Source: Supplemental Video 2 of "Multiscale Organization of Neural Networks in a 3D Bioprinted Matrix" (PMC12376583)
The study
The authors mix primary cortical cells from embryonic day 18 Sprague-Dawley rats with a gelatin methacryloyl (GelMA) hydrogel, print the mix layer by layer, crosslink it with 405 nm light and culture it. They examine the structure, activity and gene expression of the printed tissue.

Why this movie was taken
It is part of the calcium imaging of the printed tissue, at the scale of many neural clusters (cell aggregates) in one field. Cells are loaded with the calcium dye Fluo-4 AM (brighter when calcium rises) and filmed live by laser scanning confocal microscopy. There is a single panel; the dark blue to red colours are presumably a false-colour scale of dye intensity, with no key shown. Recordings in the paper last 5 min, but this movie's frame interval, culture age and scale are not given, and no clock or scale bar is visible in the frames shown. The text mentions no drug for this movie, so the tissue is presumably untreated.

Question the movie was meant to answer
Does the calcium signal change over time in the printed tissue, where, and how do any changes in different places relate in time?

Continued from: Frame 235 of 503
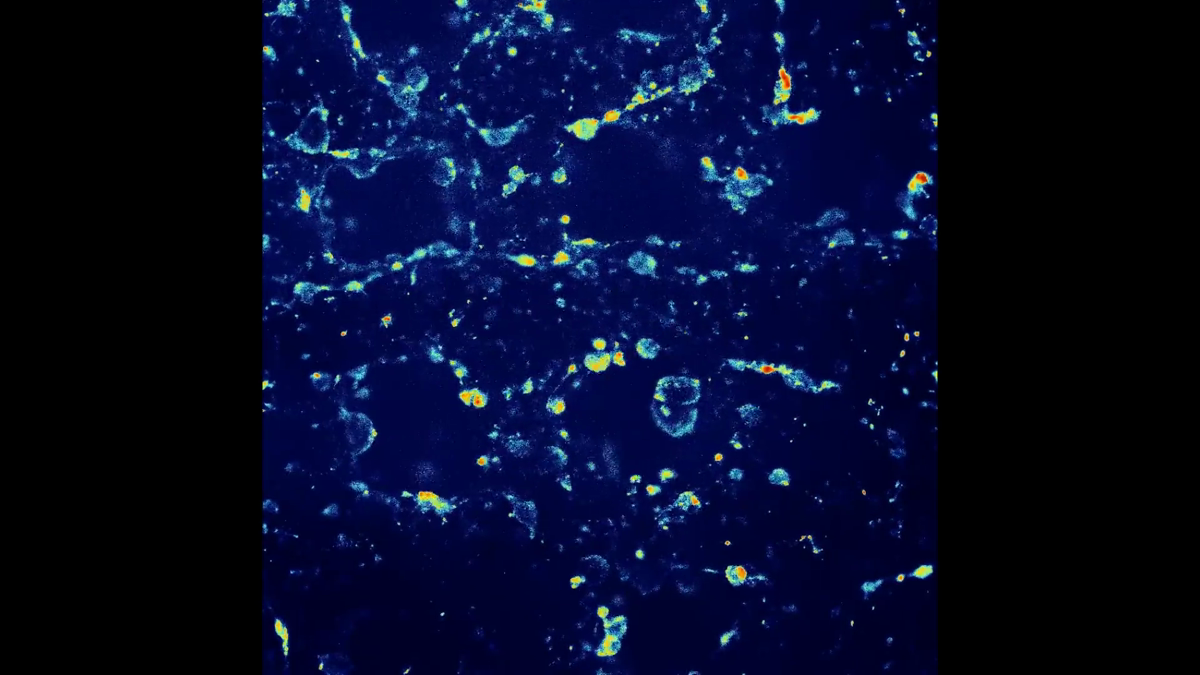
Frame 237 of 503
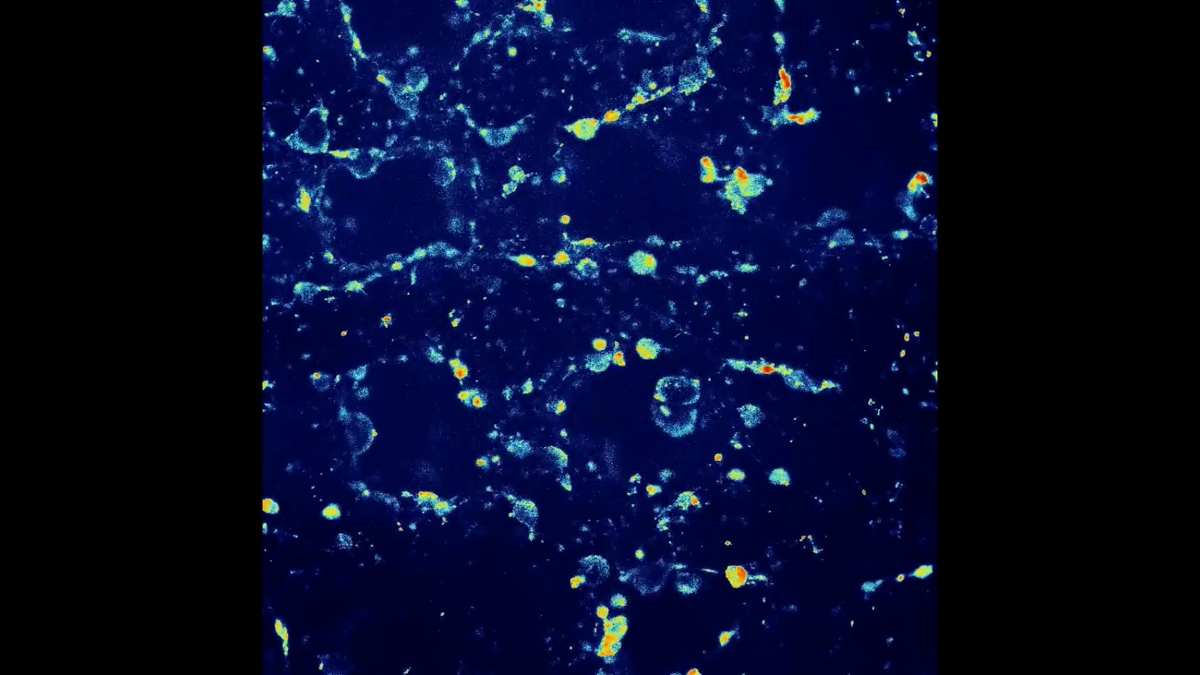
The burst has spread outward from the lower group, so frame 235 caught its early phase. In the next acquired image, at frame 236, calcium jumps in the round cell beside the double-ringed structure, the lowest clusters, two cells near the left edge, the round cell at the right end of the central strand, and the cluster above it to the right. The pair of round cells below the double-ringed structure rises too. Early firers are already falling: the large round cell on the central gap's upper border has lost almost half its rise, and those at the lower-left gap's right corner about a quarter.

Early and late cells lie at nearly the same height, and the early ones are already clearing, so scan timing alone is unlikely to explain the lag. Probably the first group recruited the others through excitatory synapses, in several directions. The upper strands and the double-ringed structure stay quiet.

The lowest clusters and the cells around the strand's end also joined the first burst, sat out the second, and were split in the third, where only the strand's end fired. Recruitment apparently depends on where a burst starts, and perhaps on how far cells have recovered.

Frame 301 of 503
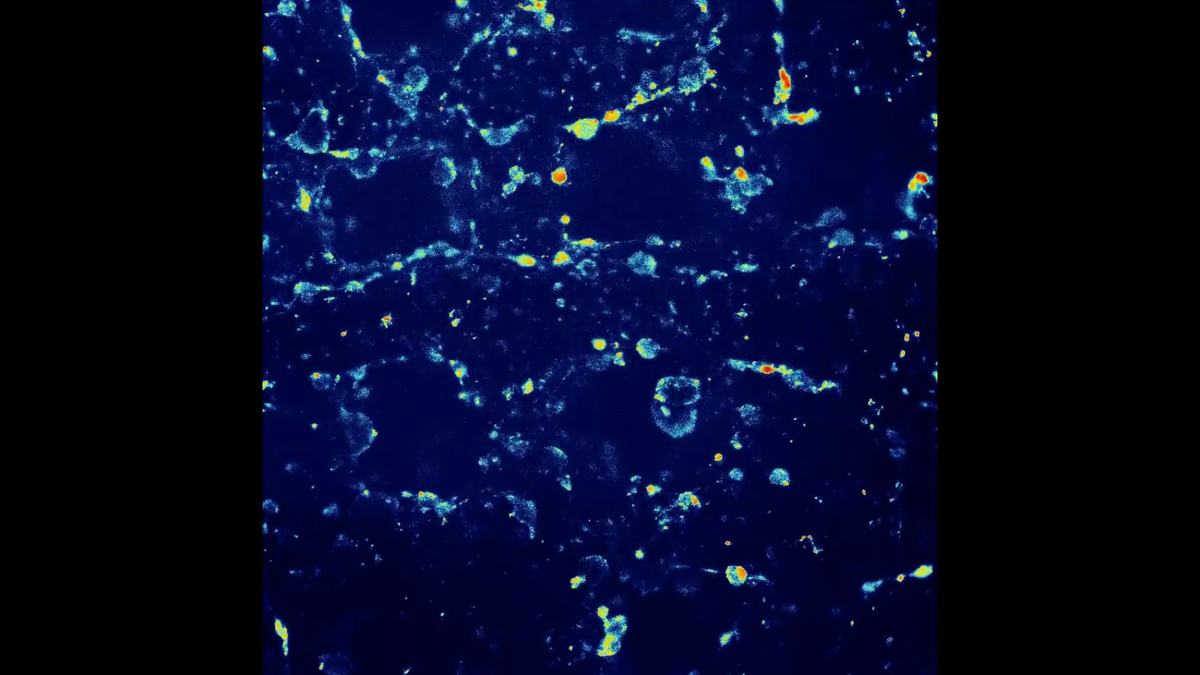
The lower cells clear most of the burst's calcium by about frame 248, although one near the left edge stays raised then and settles later. Part of this group then fires again, in the same order as before. At frame 266, cells at the lower-left gap's right corner, between the gaps and on the central gap's upper border brighten together; in the next image, at frame 269, a few of the lowest clusters follow as the first cells are already falling. All are near baseline by frame 280. The round cell beside the double-ringed structure and the upper strands do not join. A repeated core followed by the lowest cells suggests a preferred, stable route of recruitment.

This event comes only about 32 frames after the last, so my 50–60-frame recovery period is not a fixed limit. Its smaller extent would fit synapses only partly replenished.

Activity is local again afterwards. The oblique central process, probably an intrinsically excitable cell, fires at frames 243, 261 and 288. Now a round upper-central cell is strongly raised, and a small one above the right-hand cluster is also brighter, without recruiting most neighbours. This suggests that isolated firing usually falls short of igniting the network.

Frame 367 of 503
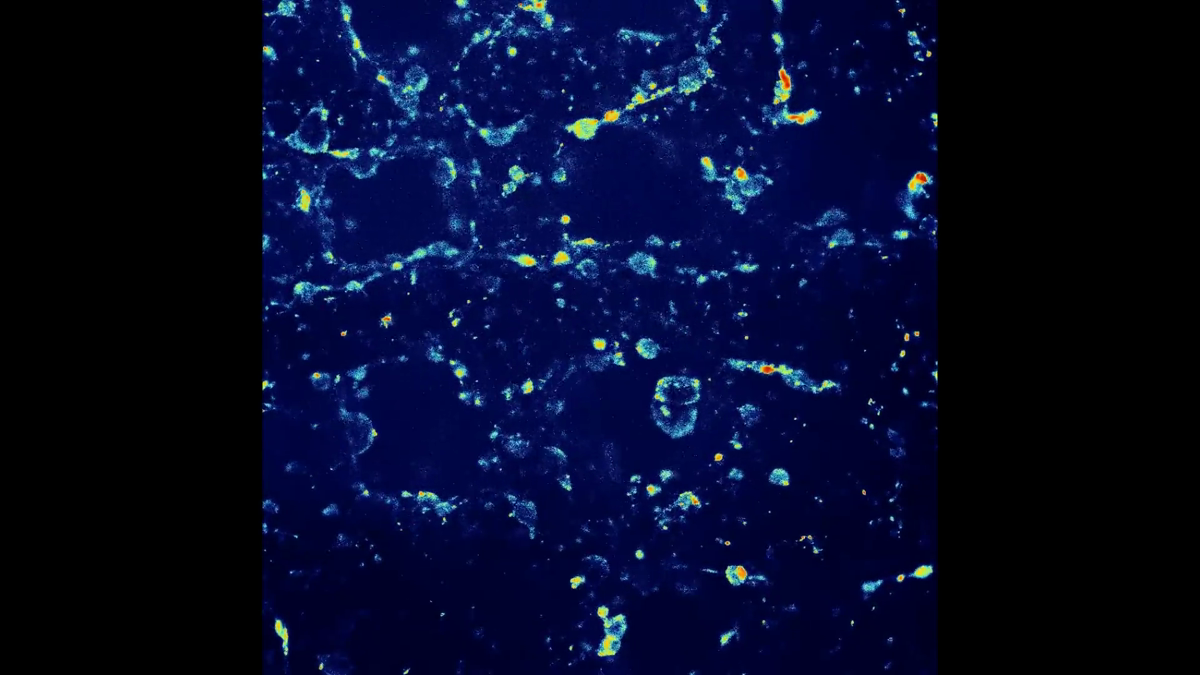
A fifth widespread burst, or sixth counting the partial one at frame 266, occurs at frame 309, and the network then returns to local firing. Calcium jumps in one new image in the round cell at the right end of the central strand, the cluster above it to the right, the right-hand elongated cluster, the central gap's upper-border cells and the round cell beside the double-ringed structure. The lower-left gap's borders and the upper strands do not respond. Nearly all are at baseline by frame 323, so connections through the central and right-hand cells are probably reused without the lower-left ones.

The upper-central cell raised at frame 301 was already fading before the burst, and the oblique central process fired one image earlier, at frame 306. Either might have added drive, but both usually fire without a burst, so order does not show cause.

Later, the process continues at frames 331 and 351, and the double-ringed structure's upper ring brightens at frame 356, again mostly on the side away from the gap, and is fading now. This repeat without a burst supports separate local signalling. The small vertical process above the lower gaps rises at frames 309 and 356, keeping its own slower rhythm.

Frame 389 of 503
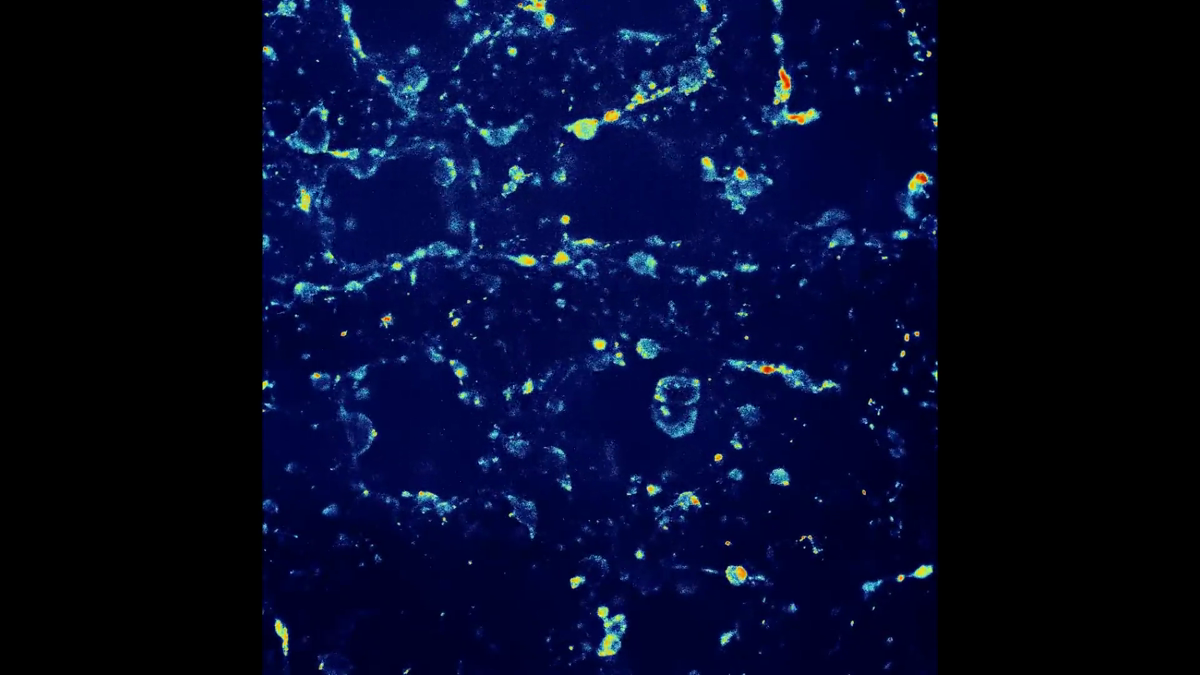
The tissue stays in its sparse, local mode, with no coordinated burst since the one at frame 309. This is the longest gap between bursts so far, at 80 frames against earlier spacings of about 32–60. Synaptic recovery alone therefore probably does not set burst timing; chance convergence of enough firing cells seems to be needed too.

The oblique process near the centre fires alone again: calcium is up along its length at frame 371, mostly cleared by frame 374 and back to baseline by frame 378. Such quick clearance fits a brief spike burst in a neuron. It has now fired about every 18–27 frames throughout the movie, through bursts and quiet spells alike, so its timing is probably set within the cell or by an input outside the imaged network. Its neighbours stay flat, so its output is too weak or too little connected to ignite the network by itself.

A cell in the cluster at the upper edge rises by frame 385 and has faded by about half now. That region led the frame 174 burst, but nothing has spread from it.

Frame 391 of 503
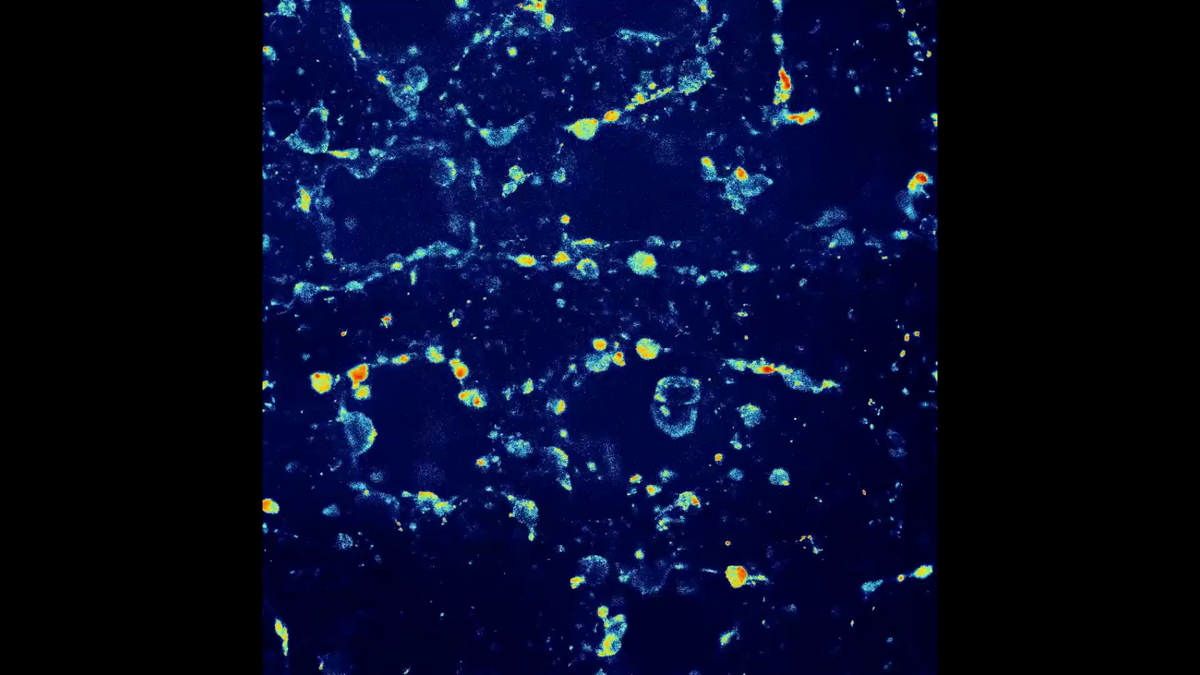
The tissue fires another broad, coordinated burst, about 82 frames after the last one, so the quiet spell was a pause and not a loss of excitability. Cells are at baseline through frame 390, then calcium jumps in a single new image. The rise is strongest along the upper border of the lower-left gap, and also includes its lower edge, cells between the gaps, both round cells near the centre, the left-edge cell and the lowest round cell. A few cells barely visible at rest also appear as their calcium rises. Almost all of these cells took part in the first burst, so membership of the lower group is stable.

At frames 234–236 the lower core led the round central cells by one image; here they rise together, so recruitment was faster, began elsewhere, or fell within one scan. Recruitment is wider than at frame 266, which followed only about 32 quiet frames, consistent with synapses having recovered more fully. It is still incomplete: the cluster above and to the right of the central strand and the lowest paired clusters do not join.

The upper strands and double-ringed structure stay quiet. The upper-edge cell that rose beforehand therefore probably did not ignite this burst through its own strand.

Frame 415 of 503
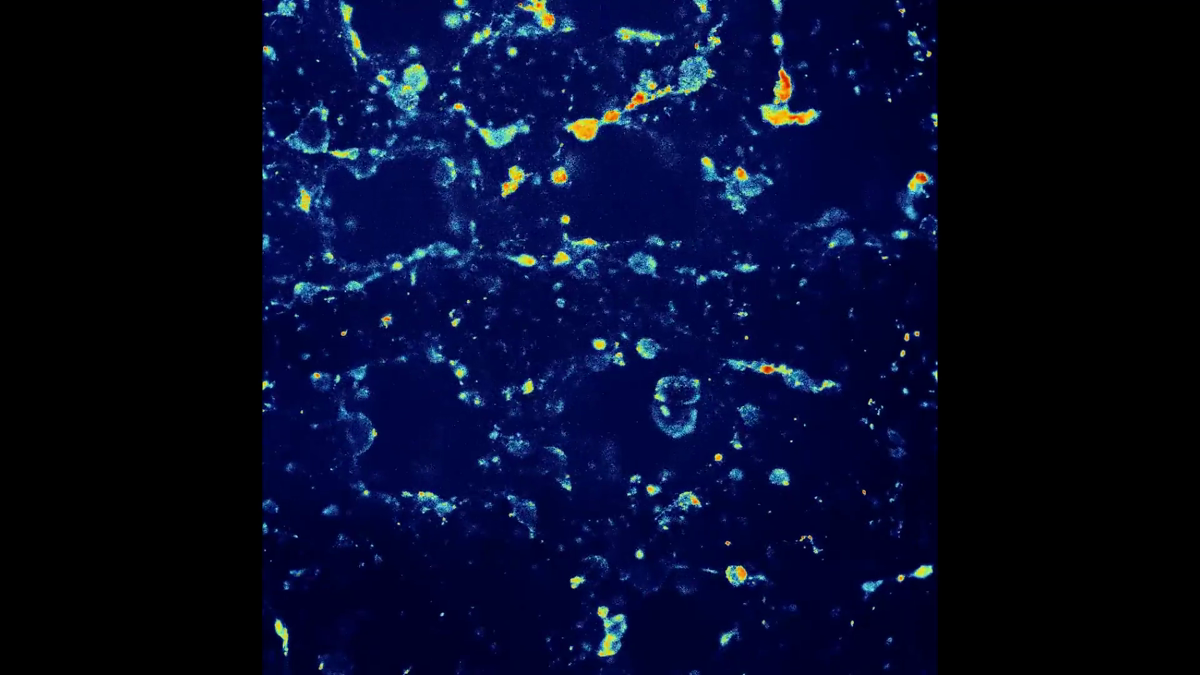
The upper cells are now firing their own burst, about 23 frames after the lower group's, the shortest spacing between broad bursts so far. Calcium is at baseline there at frame 411. In the image that began at frame 414 it is raised in the upper-edge cluster, the upper-left round cell, the oblique strand, several round cells beneath and one arm of the right-hand L-shaped cluster. Nearly all of them fired in the frame 174–176 burst. The cells bordering the upper-left gap, which fired then too, stay at baseline, so the upper assembly is itself divisible.

These cells sat out the lower burst, so their synapses were probably not depleted, and recovery seems to be set locally and not by one network-wide clock.

The lower cells have cleared most of their calcium by frame 399; the lowest round cell is still high at frame 395. They and the central strand are quiet now, perhaps still refractory or not yet reached. A spread like that at frames 174–176 could follow, and an upward scan would give a similar boundary. If none follows, the two-assembly idea I weakened at frame 177 regains support.

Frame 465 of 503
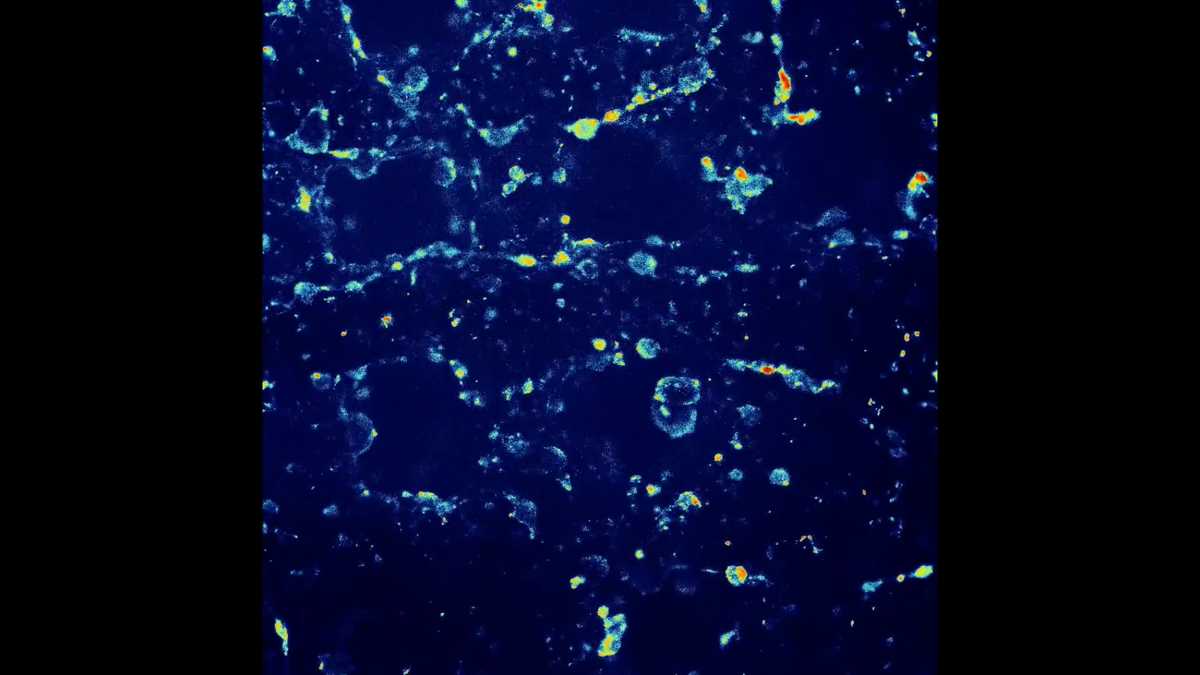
The upper cells' burst stayed local. The central strand, upper-left gap borders and lower cells remain at baseline in the next image, at frame 416, whereas the frame 174–176 burst had spread within one image. By frame 423 the oblique strand, the round cells beneath it, the upper-left cell and one arm of the L-shaped cluster have cleared most of their calcium. The two-assembly idea therefore regains support, with the links between them probably able to recruit only sometimes. The lower cells had fired about 23 frames earlier and may still have been refractory.

No further broad burst appears by frame 465. The double-ringed structure's upper ring brightens alone at frame 429, as strongly as at any time so far, with the lower ring flat. The oblique central process continues at frames 421 and 449.

In the cluster above and to the right of the central strand, the main mass and the adjoining short process rise together at frame 456 and are near baseline by frame 465. The round cell at the strand's end, which joined this cluster at frames 69, 236 and 309, stays quiet. Tight local coupling therefore probably synchronizes the cluster, while its output to former partners falls short of threshold.

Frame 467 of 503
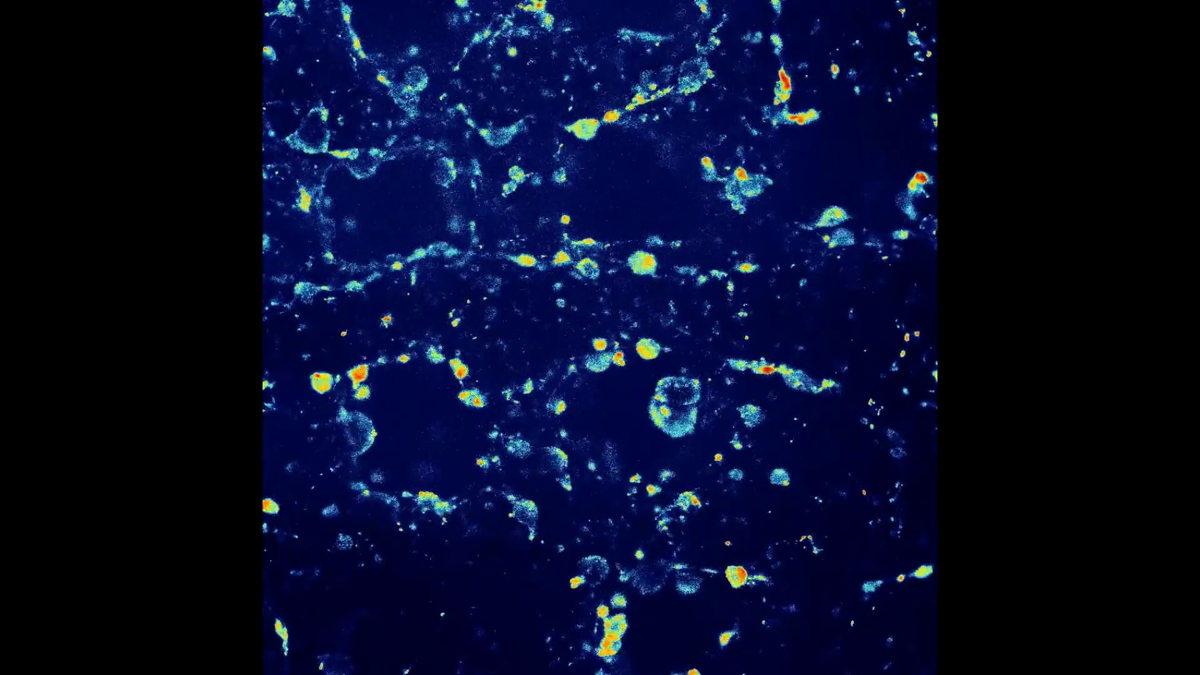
The lower and central cells fire another broad burst together, about 75 frames after the one at frame 391. They are at baseline at frame 465. In the image that began at frame 466, calcium has jumped along the upper border of the lower-left gap, in the left-edge cell, both round cells near the centre, the round cell at the right end of the central strand, a rounded cell farther right and the lowest clusters. No initiator is visible.

The upper strands stay quiet although they last fired about 52 frames ago. Refractoriness is therefore a weaker explanation, and two loosely linked assemblies become more likely. The cluster above and to the right of the central strand also barely changes. Having fired alone around frame 456, it may be locally refractory while its former partner at the strand's end responds.

The double-ringed structure's lower ring brightens on the side nearest the central gap, as at frame 176, while its upper ring hardly changes. The lower ring probably receives occasional network input, whereas the upper ring tends to signal locally.

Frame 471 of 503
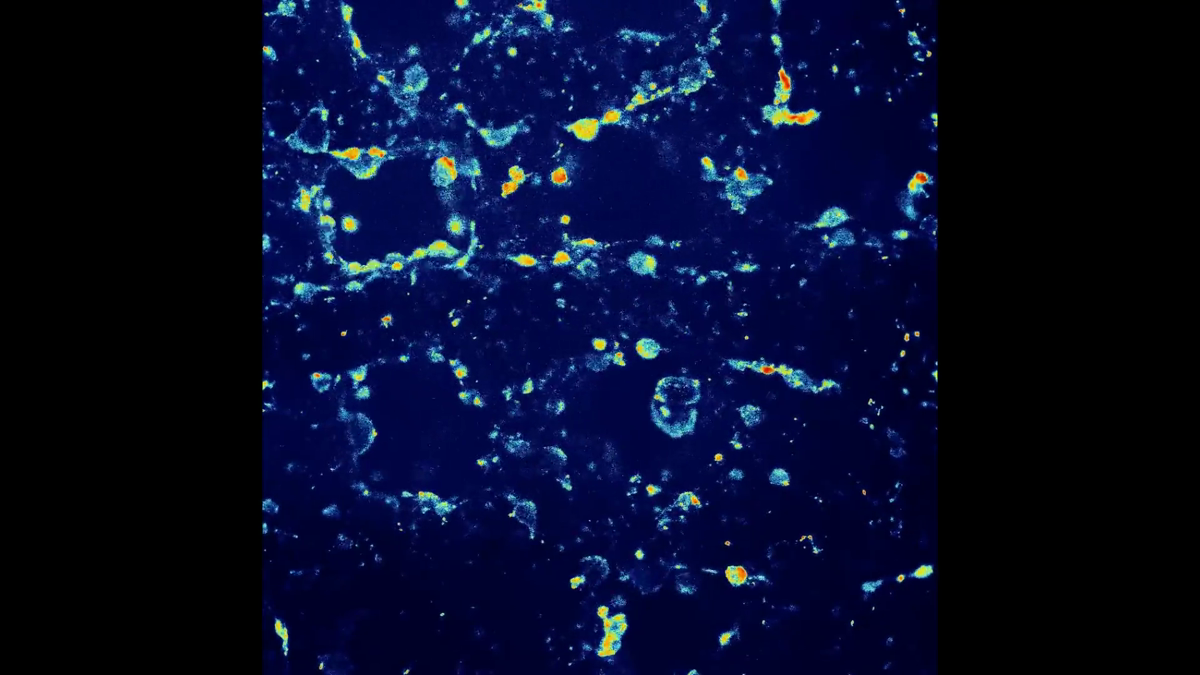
The cells around the upper-left gap have now fired their own burst, about five frames, or two acquired images, after the lower group's, as the lower cells clear their calcium. Signal roughly halves in the lower-left gap border by frame 468 and again by 471. The upper cells are flat in the image between and jump together at frame 471: all borders of the upper-left gap, rounded cells within it, round cells beneath the oblique strand, one arm of the L-shaped cluster and, more weakly, the large cell on that strand.

The upper-edge cluster and short processes, prominent at frame 414, barely respond, while the gap borders were silent then. The upper assembly therefore seems to hold two subgroups that share the round cells beneath the oblique strand.

The gap cells' silence at frame 467 was not refractoriness. Late recruitment through weak excitatory links, perhaps via a slowly firing relay, is plausible, but coincidence is also possible. The lower cells do not fire again, probably because they are still refractory.

The central strand seems divided: its left part, along the gap, fires with the upper cells, while its right-end cell, active in the lower burst, keeps fading. The strand may be where the two assemblies meet.

